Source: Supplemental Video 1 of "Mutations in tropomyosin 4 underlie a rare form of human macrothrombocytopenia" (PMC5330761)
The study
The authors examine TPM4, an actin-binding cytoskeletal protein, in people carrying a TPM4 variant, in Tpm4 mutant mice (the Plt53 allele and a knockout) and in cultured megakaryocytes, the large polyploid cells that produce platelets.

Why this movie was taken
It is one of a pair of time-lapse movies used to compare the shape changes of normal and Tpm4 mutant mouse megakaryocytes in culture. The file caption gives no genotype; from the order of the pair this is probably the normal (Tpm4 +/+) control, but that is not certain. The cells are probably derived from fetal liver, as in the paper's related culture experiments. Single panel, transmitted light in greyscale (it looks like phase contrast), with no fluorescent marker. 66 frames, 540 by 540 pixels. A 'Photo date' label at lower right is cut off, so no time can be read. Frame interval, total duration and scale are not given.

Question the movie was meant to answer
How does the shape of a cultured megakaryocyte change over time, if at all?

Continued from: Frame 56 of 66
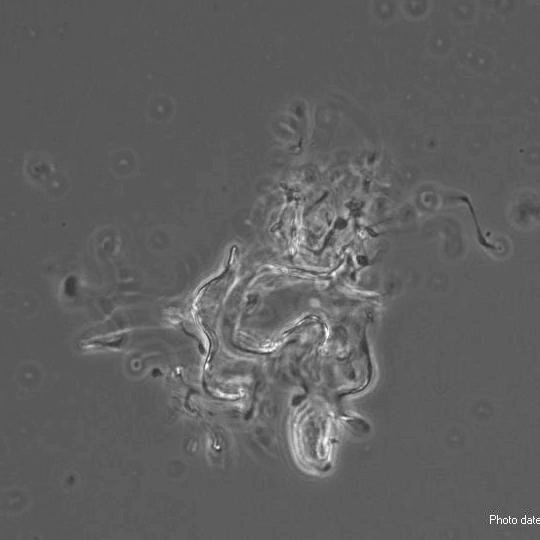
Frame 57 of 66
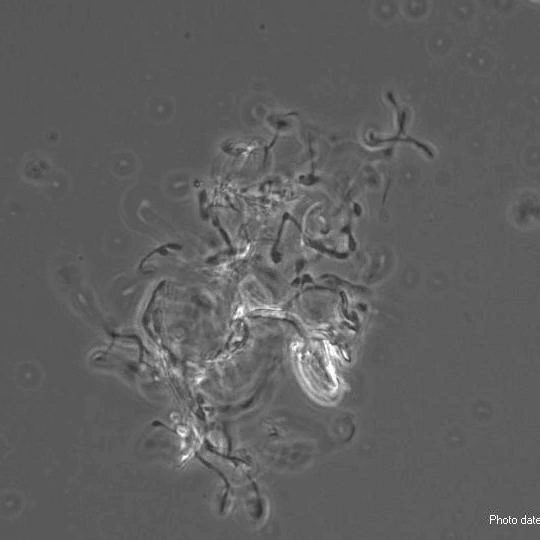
The megakaryocyte is converting much of its remaining body into slender, knob-tipped processes, giving its most convincing proplatelet-like architecture so far. Within one interval the winding cords give way to thin, rounded panels framed by narrow edges, and the crowded tangle opens into bent, forked strands with swollen ends. Two new knob-tipped shafts also reach out from the opposite corner of the body, so outgrowth is no longer concentrated on one side. Membrane and cytoplasm have probably drained from the panels into microtubule-supported shafts, while actomyosin bends and branches them; each branch adds another end, where platelets form in other cultures.

The bright, nested lobe survives, drawn closer to the body and linked by a thick, arched cord. Its dark granules have not returned, so a brief focus change explains their loss less well.

Beyond the outgrowth, a three-armed piece replaces frame 56's bent strand, though I cannot match them. Its attachment is unclear, so release is possible but unproven. Swellings remain mostly terminal, without regular beads.

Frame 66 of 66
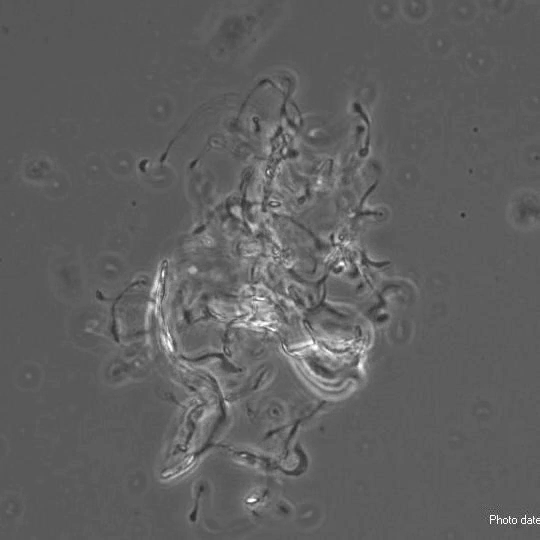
The megakaryocyte has spent most of its compact body on a branched, proplatelet-like network, and it ends the movie still remodelling. Through frame 61 the outgrowth fills with thin, knob-tipped shafts, and other processes radiate from the rest of the cell, as expected if microtubule-supported shafts draw on reserve membrane while actomyosin bends and branches them. The three-armed piece is succeeded by a forked strand reaching back to the network by frame 61, which favours a tether, if it is the same piece. By frame 66 the area enclosed by the cell and its processes is about seven to nine times that of the starting sphere.

The nested lobe stays compact on its narrowing cord to frame 63, then opens at frame 64 into a broad, curved-fold pouch. It was therefore probably holding folded membrane, further weakening my nuclear-remnant reading. One body edge persists as a long cord.

At frames 65 and 66 a dumbbell-shaped piece lies beyond the network, resembling barbell proplatelets released in other cultures. A knob-ended strand there curves back toward the network at frame 64, and a faint blurred arc leads from the dumbbell at frame 66, so an out-of-focus tether is more likely than release. The cell thus goes from sphere to network through repeated folding and reopening, not steady elongation; one cell of uncertain genotype cannot show TPM4's role.

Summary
Megakaryocytes make platelets by converting stored internal membrane into proplatelets. In other cultures, thick pseudopods come first, sliding microtubules then lengthen the shafts, and bending and branching multiply their ends [PMC6678703]; actomyosin, tuned by tropomyosins, is thought to shape the membrane reserve and the branches. No frame interval is given, so times here are frame numbers.

The cell starts round and granular (frame 1), loses symmetry by frame 10 and forms lobes at frames 11–13. The lobes partly refold, then reopen by frame 18. A knob-tipped arm forms by frame 27, while the body unravels into winding folds. From frames 30 to 46, shafts, bays and thin sheets repeatedly form, bend and fold back as the body flattens. A branched outgrowth appears at frame 42 and becomes forked strands by frame 50. The body is reduced to curved rims and cords by frames 54–57. By frame 66 a wide tangle of knob-tipped processes surrounds the remaining folds, and the area enclosed by the cell and its processes is about seven to nine times the starting footprint. Membrane unfolding and microtubule support probably drive this change, but neither was labelled.

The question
The megakaryocyte changes shape profoundly, from a compact sphere (frame 1) through folded lobes (frames 13–27) and a flattened body with arms (frames 37–46) to a branched, proplatelet-like network (frames 57–66). The course is not steady: lobes close and reopen, and shafts bend, disappear or reappear. The movie answers clearly that the shape changes, but only partly how. Slender, knob-tipped processes support proplatelet formation, yet regular beads and definite platelet release are not shown. In the paired movie (70 frames), one cell keeps lobing and refolding but never extends slender processes and ends no larger in footprint than it began, while another stays nearly round. Shape change alone is therefore not enough; what sets this cell apart is the net unfolding into a network. With one responding cell per movie and no genotype in the captions, the contrast cannot be assigned to TPM4.

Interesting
1. The cell seems to remodel in bursts (for example frames 12–13 and 55–56), but the rhythm is probably largely in the sampling. In the paired movie, two separate cells change more or less on the same frame steps (rank correlation 0.71), and both movies show closely matched frames about every 3.9 frames, as expected if frames are unevenly spaced in time. True bursts of tension build-up and release remain possible, with low confidence. Recordings with a time stamp on every frame, with and without blebbistatin, would test this.

2. Compact folds open late: the bright-rimmed pocket at frames 43–45 and the nested lobe at frame 64. Parts of the membrane reserve may be held back and used in turn, and no nuclear remnant is identifiable at the end. Confidence is moderate for unfolding and low for staged use. Membrane and DNA dyes would separate stored membrane from nucleus.

3. A dumbbell-shaped piece lies beyond the network at frames 65 and 66. It resembles a released barbell proplatelet, but confidence in release is low: a knob-ended strand there curves toward the network at frame 64, a faint arc leads from the piece at frame 66, and earlier apparent detachments proved to be, or may have been, tethered. Through-focus imaging with CD41 and tubulin labels, or gentle flow, could settle it.

